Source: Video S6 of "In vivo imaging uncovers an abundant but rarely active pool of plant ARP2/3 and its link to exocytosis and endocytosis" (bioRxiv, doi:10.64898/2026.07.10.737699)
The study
ARP2/3 is a seven-subunit protein complex that starts new branched actin filaments. The authors image tagged subunits of ARP2/3 and of its activator, WAVE/SCAR, in the outer (cortical) cytoplasm of plant epidermal cells, and examine how they relate to the cytoskeleton and to membrane trafficking.

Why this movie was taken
It belongs to the part comparing ARP2/3 with cortical actin filaments. It shows an epidermal cell of the hypocotyl (seedling stem) of a 5-day-old Arabidopsis seedling; no drug treatment is mentioned. Green is GFP-ARPC5, an ARP2/3 subunit expressed from a ubiquitin promoter; magenta is LifeAct-RFP, which labels actin filaments. Both are overlaid in one panel. Imaging is by variable angle epifluorescence microscopy, which lights only a thin layer near the cell surface. Exposure 400 ms; 120 frames, with the printed clock (mm:ss) running from 00:00 to 00:47, so about 0.4 s per frame. Scale bar 5 µm. Brightness and contrast were adjusted.

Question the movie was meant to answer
Where is the GFP-ARPC5 signal relative to actin filaments, and how do the two behave over time?

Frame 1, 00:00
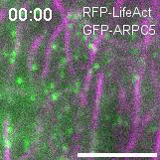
The outer cytoplasm of this hypocotyl cell contains an actin array that is continually rebuilt just beneath the plasma membrane. ARP2/3 is one of its nucleators: once switched on by WAVE/SCAR, it binds the side of an existing filament and starts a daughter branch at roughly 70°, as known mainly from work with purified proteins. Plant cells also make filaments with formins, and myosins move and bundle them, so not every filament need come from ARP2/3. The movie asks whether the complex gathers on actin, and whether filaments appear or change where it does.

At the start, LifeAct marks mostly long, roughly parallel strands, which may be single filaments or bundles. GFP-ARPC5 sits in discrete, near-diffraction-limited spots above a hazy background, probably a mix of freely diffusing subunit or complex and out-of-focus signal. A spot bright enough to stand out in a 400 ms exposure is probably held in place, and may contain several complexes. Some spots touch a strand's side or end, but many lie in gaps with no detectable actin, so ARPC5 does not simply coat filaments. Two strands meet at a fork without a sharp ARPC5 spot at the junction; this could be a branch, a splitting bundle or a crossing. One frame cannot separate chance overlap from binding, nor show whether a spot is nucleating.

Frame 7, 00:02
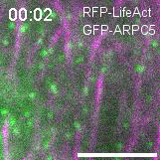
ARPC5 spots turn over faster than the actin they sit among. Within about two seconds nearly all the starting spots have vanished, shifted or been replaced, while most LifeAct strands keep their course. This qualifies my earlier "held in place": most spots stay only briefly, perhaps through short binding, transport or movement out of the thin lit layer. At this sampling, individual spots are hard to link.

A few sites are exceptions. One spot stays on the leftmost strand for over a second, where the bright actin seems to end, then disappears. That strand becomes clearer and now shows beyond the site, but it was faintly present at the start, so this need not be ARP2/3-driven growth. Two other sites, one on the central strand and one on a fainter strand below it, are also occupied in most frames so far, so a minority of ARPC5 may be docked, or arrive repeatedly at one place.

The fork's left arm loses roughly 2 µm of distinct signal, mostly within a second. Subunit loss from a pointed end, about 0.2 µm/s in dark-grown Arabidopsis hypocotyls (PMC13280191), would be too slow; severing or displacement out of the layer fits better. ARPC5 now lies beside the remaining stub, but arrived after the fading began.

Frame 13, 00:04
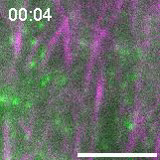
The cortex keeps most of its actin layout while ARPC5 comes and goes quickly, and the fork now has its own visit. An ARPC5 spot appears at or just beside the fork's apex soon after the last note, stays close for roughly two seconds, and is gone at the end of this interval. The fork was there first, so this spot did not create it. ARP2/3 may have bound an existing junction, or simply passed or paused nearby.

The left arm meanwhile regains part of its distinct LifeAct signal along its old course, but its outermost micrometre or so stays lost. Movement out of the thin lit layer and back could explain the recovery, and severing or disassembly the missing end, so neither is excluded. The recovery overlaps the visit, too loosely to show cause.

Elsewhere, the upper-left strand shrinks to a short bright segment, and the central strand's lower part fades without a lasting ARPC5 spot there. Other bright spots, including one in an actin-poor gap, last under a second, so brief residence is not confined to detectable filaments.

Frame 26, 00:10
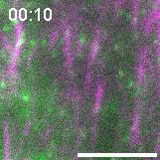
The cortex now remodels strand by strand while ARPC5 keeps visiting briefly, both on actin and in gaps. Fewer spots stand out than at the start, but strands soften too, so the thin lit layer is probably slightly out of focus and the drop need not mean less ARP2/3.

The leftmost strand's bright LifeAct segment lengthens downward by about 1.5 µm in five to six seconds. ARPC5 appears on its side at 00:06, near its lower end at 00:07 and over its middle at 00:10; these may be different spots. A faint continuation was visible by 00:05, before the end visit, and the average rate, about 0.3 µm/s, is well below the 1.6–1.8 µm/s typical of growing filaments in dark-grown hypocotyls (PMC13280191). Added filaments, bundling or movement into the lit layer therefore fit at least as well as polymerization. A faint oblique strand meets it from the left, but no branch can be seen growing from an ARPC5 spot.

The fork comes apart: its left arm fades over several seconds to a short fragment and the apex loses definition, while the right arm survives. ARPC5 overlaps that right arm at 00:05 and again at 00:08–00:09 without a visible new branch, so contact with detectable actin is not reliably followed by branching.

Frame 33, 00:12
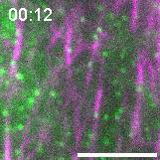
ARPC5 settles on the isolated strand toward the right. From about 00:11 a spot sits on its side, and from 00:12 another sits near its lower end; both are still there now. Many more spots stand out at 00:12, both on strands and in gaps, but LifeAct brightens and sharpens everywhere within the same second, so better focus rather than new recruitment probably explains the jump. The two docked spots may therefore have arrived earlier.

An oblique actin connection also becomes clear. A steep LifeAct arm already leans off the left central strand at 00:10; at 00:12 it appears joined to the bright patch on the right strand of the pair, making a link about 1.5 µm long. Once the link is clear, ARPC5 sits on the left strand just above the junction for at least two frames. Plant cortical filaments can elongate at 1–2 µm/s (PMC13280191), fast enough to add the missing part, but no tip is seen advancing, the arm preceded the spot, and a filament coming into focus would look the same.

The right-hand strand of the pair looks patchy. ARPC5 appears in one of its gaps at 00:12, after the fading began, while spots stay near its upper end for roughly half a second.

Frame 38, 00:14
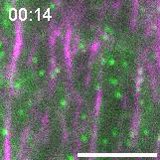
A LifeAct strand comes into view through a site already occupied by ARPC5, the clearest such order so far. Left of the central pair, hazy ARPC5 signal at 00:13 resolves into a spot or close pair that stays put for over a second, while a short actin patch above it becomes a strand over 3 µm long, running past the site and beyond it. ARP2/3 may be nucleating here. However, faint actin was already nearby at 00:12 and the strand shows on both sides of the spot, so an existing filament entering the lit layer or gaining bundle partners fits equally well.

The oblique link loses continuity within about half a second, leaving the short, steep piece beside the left strand that was there before it; the part that bridged the gap was transient. Its right-hand partner regains a faint continuous course, so displacement explains its patchiness better than breakage. The leftmost strand's faint lower end changes little, with ARPC5 now beside it.

On the isolated strand toward the right, ARPC5 keeps its place on the side and near the lower end, about three seconds after it became clear there, with no branch visible at either site.

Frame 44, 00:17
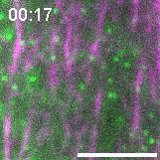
Some ARPC5 outlasts the usual brief visit. On the strand left of the central pair, a spot settles about 0.7 µm above the earlier pair around 00:15 and stays within roughly 0.3 µm of that site until 00:17, while a neighbour beside the strand lasts into 00:16 and vanishes. On the isolated right-hand strand the side spot has now held its place for over five seconds. Such pauses fit actin-bound complexes, but no branch emerges and neither strand lengthens at its spot, so ARPC5 may bind without visibly nucleating. Detectable actin is not required either: a site in the actin-poor gap right of the central pair also stays occupied for over two seconds, though crowding there makes replacement possible.

Near the leftmost strand, ARPC5 flanks a faint oblique actin wisp at 00:15. The wisp becomes a clearer strand at 00:16, once those spots have gone, then frays. Nucleation is possible, but actin was there first.

The leftmost strand's faint lower end fades by about 1 µm before ARPC5 briefly meets it. Farther right, over 2 µm of actin comes into view above a bright patch within about a second, without a visible advancing tip; a filament entering the lit layer is more likely than growth.

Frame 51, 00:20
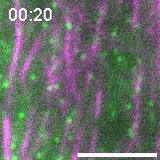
Some ARPC5 stays on actin for many seconds, without a visible branch. On the isolated strand toward the right, the spot that became clear at 00:11 still holds essentially the same position at 00:20, within about 0.1 µm, amid rapid turnover elsewhere; a second has stayed near the strand's lower end since 00:12. This looks more like complex docked on actin, or on something beneath it, than chance overlap, although successive arrivals at one site are possible. Another spot stays on the upper part of the left central strand through 00:19–00:20.

The wisp beside the leftmost strand sharpens from its lower part upward, becoming a strand over 2 µm long. ARPC5 lay just below it at 00:17, which would allow nucleation, but actin was there already, so bundling or movement into the lit layer fits as well.

An oblique link rejoins the central pair by 00:20, close to its 00:12 course. That recurrence favours a filament shifting in and out of view, though ARPC5 lies beside it again.

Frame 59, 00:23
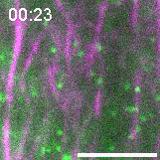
ARPC5 dwells for seconds at a few sites, still without a visible branch. On the isolated strand toward the right, the side spot has kept its place since about 00:11, now some twelve seconds, and the lower-end spot nearly as long. That strengthens the docking reading, though exchange of complexes at one site would look the same. Long stays are not confined to actin: a spot appears in the actin-poor gap at 00:20 and stays near the same place through 00:23, so the membrane or another cortical structure could also hold ARP2/3.

Strand ends give mixed answers. At the lower end of the oblique strand beside the leftmost one, ARPC5 sits for a second or more around 00:20–00:22; the strand gains roughly 0.7 µm of faint length past it, then its lower part fades by 00:23. ARPC5 also sits at the lower end of the short segment right of center, which does not lengthen. Occupancy therefore does not predict growth.

The leftmost strand's upper part extends down by roughly 1 µm, mostly after 00:22, nearly closing its gap. ARPC5 gathers beside it, but faint actin already lay in the gap, so bundling or movement into the lit layer remains likely. The oblique central link disappears again, consistent with a transient contact.

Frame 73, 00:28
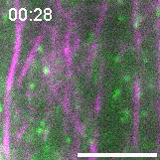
The leftmost actin strand becomes continuous during this interval, its LifeAct gap filling progressively from 00:23 and level by about 00:26. ARPC5 lies beside the gap at 00:24–00:25, while filling is already under way, and no branch appears. Bundling or settling into the lit layer therefore remains likelier than nucleation. At 00:26–00:27 an ARPC5 spot holds its place on this strand's upper part for about a second; a second spot lies nearly 3 µm lower before the first is gone, so these are separate visits rather than one spot moving along.

On the isolated right-hand strand, the long-lived side spot stays bright until 00:24 after some twelve seconds, is indistinct at about 00:25, then ARPC5 reappears about 0.3–0.4 µm lower. The lower-end spot is lost around 00:25. Repeated binding could explain the return, but one docked cluster shifting with the strand, blinking or losing focus could too. The spot in the actin-poor gap also goes by about 00:25.

Left of the central pair, the strand loosens into haze while ARPC5 still visits nearby; it evidently does not keep the strand distinct. The neighbouring oblique strand regains about 1 µm at its lower end around an ARPC5 visit at 00:26, again where faint actin already existed.

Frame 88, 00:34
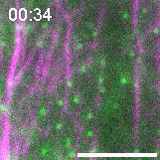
The cortex gains a fork, but by joining existing actin rather than by visible branching. The oblique strand beside the leftmost one, separate at its lower end at 00:28, shifts and loosens, then converges with it at a narrow angle by 00:32–00:34. Two ARPC5 spots sit at or beside the meeting point at 00:32 and are gone by 00:34 while the fork persists. Because both strands were there first, contact or zippering into a bundle fits best. ARP2/3 may simply bind where actin meets, although a new filament hidden within the fork cannot be excluded.

Left of the central pair, the haze resolves into several short parallel strands by 00:32. ARPC5 occupied this area at 00:28–00:29, and a spot returns about 0.4 µm lower at 00:32–00:33, so nucleation is possible, but diffuse actin was already present and could have bundled or settled into the lit layer.

The isolated right-hand strand closes its gap, with hazy ARPC5 near the old segment end at 00:32. Faint actin already lay there, so that visit need not have driven growth.

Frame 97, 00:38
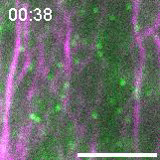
The cortex loses one fork and strengthens another contact, again mostly by rearranging existing actin. The oblique strand beside the leftmost one loses its clear lower connection by about 00:36–00:37, after an ARPC5 spot briefly occupied the meeting point at 00:36. This separation favours reversible contact over a stable branch; ARPC5 could bind such sites without holding them together.

On the right-hand strand, ARPC5 sits at nearly the same place at 00:35 and 00:36, just as an oblique LifeAct arm becomes clear beside it, and a spot lies there again at 00:38. That order is compatible with branching, but the arm was already faintly visible at 00:34 and the main strand bends near the contact, so lateral movement into contact is at least as likely.

The right strand of the central pair loses its last bright segment by about 00:37–00:38, after receding gradually. ARPC5 outlasts it: a spot stays near the strand's upper course from about 00:36, and others remain in the widened gap, so loss of detectable actin does not clear ARPC5.

Left of the central pair, the bundle of short strands thins and gains an oblique lower piece from about 00:36. ARPC5 flanks it at 00:36–00:37, but patchy actin was there first, so nucleation remains only possible.

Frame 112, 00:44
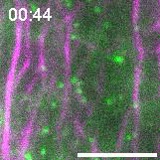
The right-hand strand gains a lower fork, the closest match here to ARPC5 marking a branch site, though the order of events argues against simple branching. A LifeAct arm nearly 3 µm long becomes clear beside it, its lower part visible by 00:39. ARPC5 lies near its upper end at 00:40, on the arm at 00:42 and at the junction at 00:44. Actin precedes the junction spot, and the narrow angle (roughly 20°, against the expected 70°) suits contact or bundling better. The older upper arm withdraws and the main strand straightens, supporting the lateral contact I proposed.

On the left central strand, ARPC5 stays near one site from 00:41 to 00:43. A fork sharpens at 00:43 about 1.5 µm below, from an arm already faintly present, and fades by 00:44; ARPC5 does not mark its apex.

The oblique strand rejoins the leftmost one, with ARPC5 at their contact around 00:42–00:43, again consistent with reversible contact.

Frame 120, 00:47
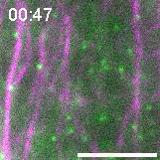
The cortex ends as it began: most ARPC5 visits turn over within about a second, sometimes returning to the same actin sites, while strands shift and reconnect. ARPC5 marks the leftmost strand's fork at 00:44 and again at 00:47, without a steady spot between. It also reappears near one height on the strand left of the central pair at 00:44, 00:46 and 00:47. This suggests preferred binding sites, though chance returns are possible.

That second strand joins the oblique strand below within half a second. Gaining nearly 2 µm so fast, over faint existing actin, fits movement into the lit layer better than polymerization.

On the central strand, ARPC5 stays near the lower part from 00:45 to 00:46, at the top of an oblique arm clearest at 00:46. This is essentially where a fork was already visible at 00:43, before the spot, so ARP2/3 here probably visits an existing crossing or contact rather than starting the arm, which soon fades. The right-hand lower fork outlasts its junction spot, so sustained detectable ARPC5 is not needed to keep it.

Many spots still occupy the actin-poor gap, and one keeps its place there for nearly three seconds, so longer stays do not require detectable actin.

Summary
The cortex of this hypocotyl cell holds two layers of activity with different tempos. LifeAct-labelled strands keep their courses for seconds to tens of seconds, while most ARPC5 spots are gone within one or two 0.4 s frames. A minority stay for seconds, more often than chance replacement would give. The longest sit on the side (about 00:11–00:24) and near the lower end (00:12–00:25) of the isolated right-hand strand, but others sit in actin-poor gaps, such as one at about 00:20–00:25. From other work, ARP2/3 starts branches at about 70° from existing filaments. Here no branch visibly grew from a spot. The forks were narrow and mostly formed or separated as existing actin shifted: one was lost by 00:10, the leftmost strand's fork formed by 00:34, opened by 00:37 and rejoined by 00:42–00:44, and a right-hand fork became clear by 00:44. Over the movie, the leftmost strand closed its gap (00:23–00:26) and the right-hand strand also became continuous, while the right strand of the central pair receded and was largely gone by 00:38. Bundling and movement through the lit layer probably explain much of this, though polymerization cannot be excluded; focus sharpened at about 00:12, when several strands and many spots seemed to appear.

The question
The movie answers this partly. ARPC5 is punctate: some spots lie on strand sides, ends or junctions (00:20, 00:47), but many lie in gaps without detectable actin (00:00, 00:34, 00:47), so it does not coat filaments. About 26–30% of spots fall on strands, against 18–21% of positions shifted sideways; for isolated brief visits the figures are 18% and 16%, not distinguishable from chance. Any excess therefore lies mainly in longer or repeated stays, and signal leaking between the overlaid channels may inflate it. In time, ARPC5 turns over much faster than most strands, and LifeAct at a site is on average no brighter one to two seconds after a brief visit than before it. The best candidates for nucleation, at 00:11–00:14, remain ambiguous because faint actin was already nearby and focus was changing. At the rate known from dark-grown hypocotyls (1.2 × 10⁻⁴ side branches per µm² per second, PMC13280191), this roughly 100 µm² field would show about one new branch or none in 47 s. Most spots are thus unlikely to be starting visible branches, but branches too short or dim to resolve cannot be excluded.

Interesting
1. *ARPC5 persists where actin is lost.* Spots still occupy the central gap at 00:47, and some hold their place there for seconds. They could be membrane-associated or inactive complexes, complexes on very fine actin or on microtubules, or excess tagged subunit outside the complex. In leaf pavement cells most ARP2/3 appears to be a latent, organelle-associated pool (PMC3709099), and in the paper's companion microtubule movie ARPC5 spots overlap microtubules about as much above chance as they overlap actin here. The observation is firm, the cause open. Test: image ARPC5 with a second ARP2/3 subunit, WAVE/SCAR, microtubules or endocytic markers, and after latrunculin.

2. *Some ARPC5 docks for over ten seconds without a branch.* The two sites on the right-hand strand were held for about twelve to thirteen seconds, and ARPC5 then returned slightly lower. They could be inactive complexes bound to actin, old branch points with an unseen daughter, or complexes on a structure beneath the strand. The long occupancy is firm; whether it is one complex or repeated binding is open. Test: faster single-particle imaging with bleaching of single sites, and the same tracking in *wave/scar* mutants.

3. *Narrow forks join and separate near ARPC5.* Reversible contact or zippering is more likely than branching, and ARP2/3 may only visit. I am fairly confident of contact, but unsure of any role for ARP2/3. Test: measure fork angles and lifetimes in *arp2/3* mutants, and with crosslinkers or myosins disrupted.

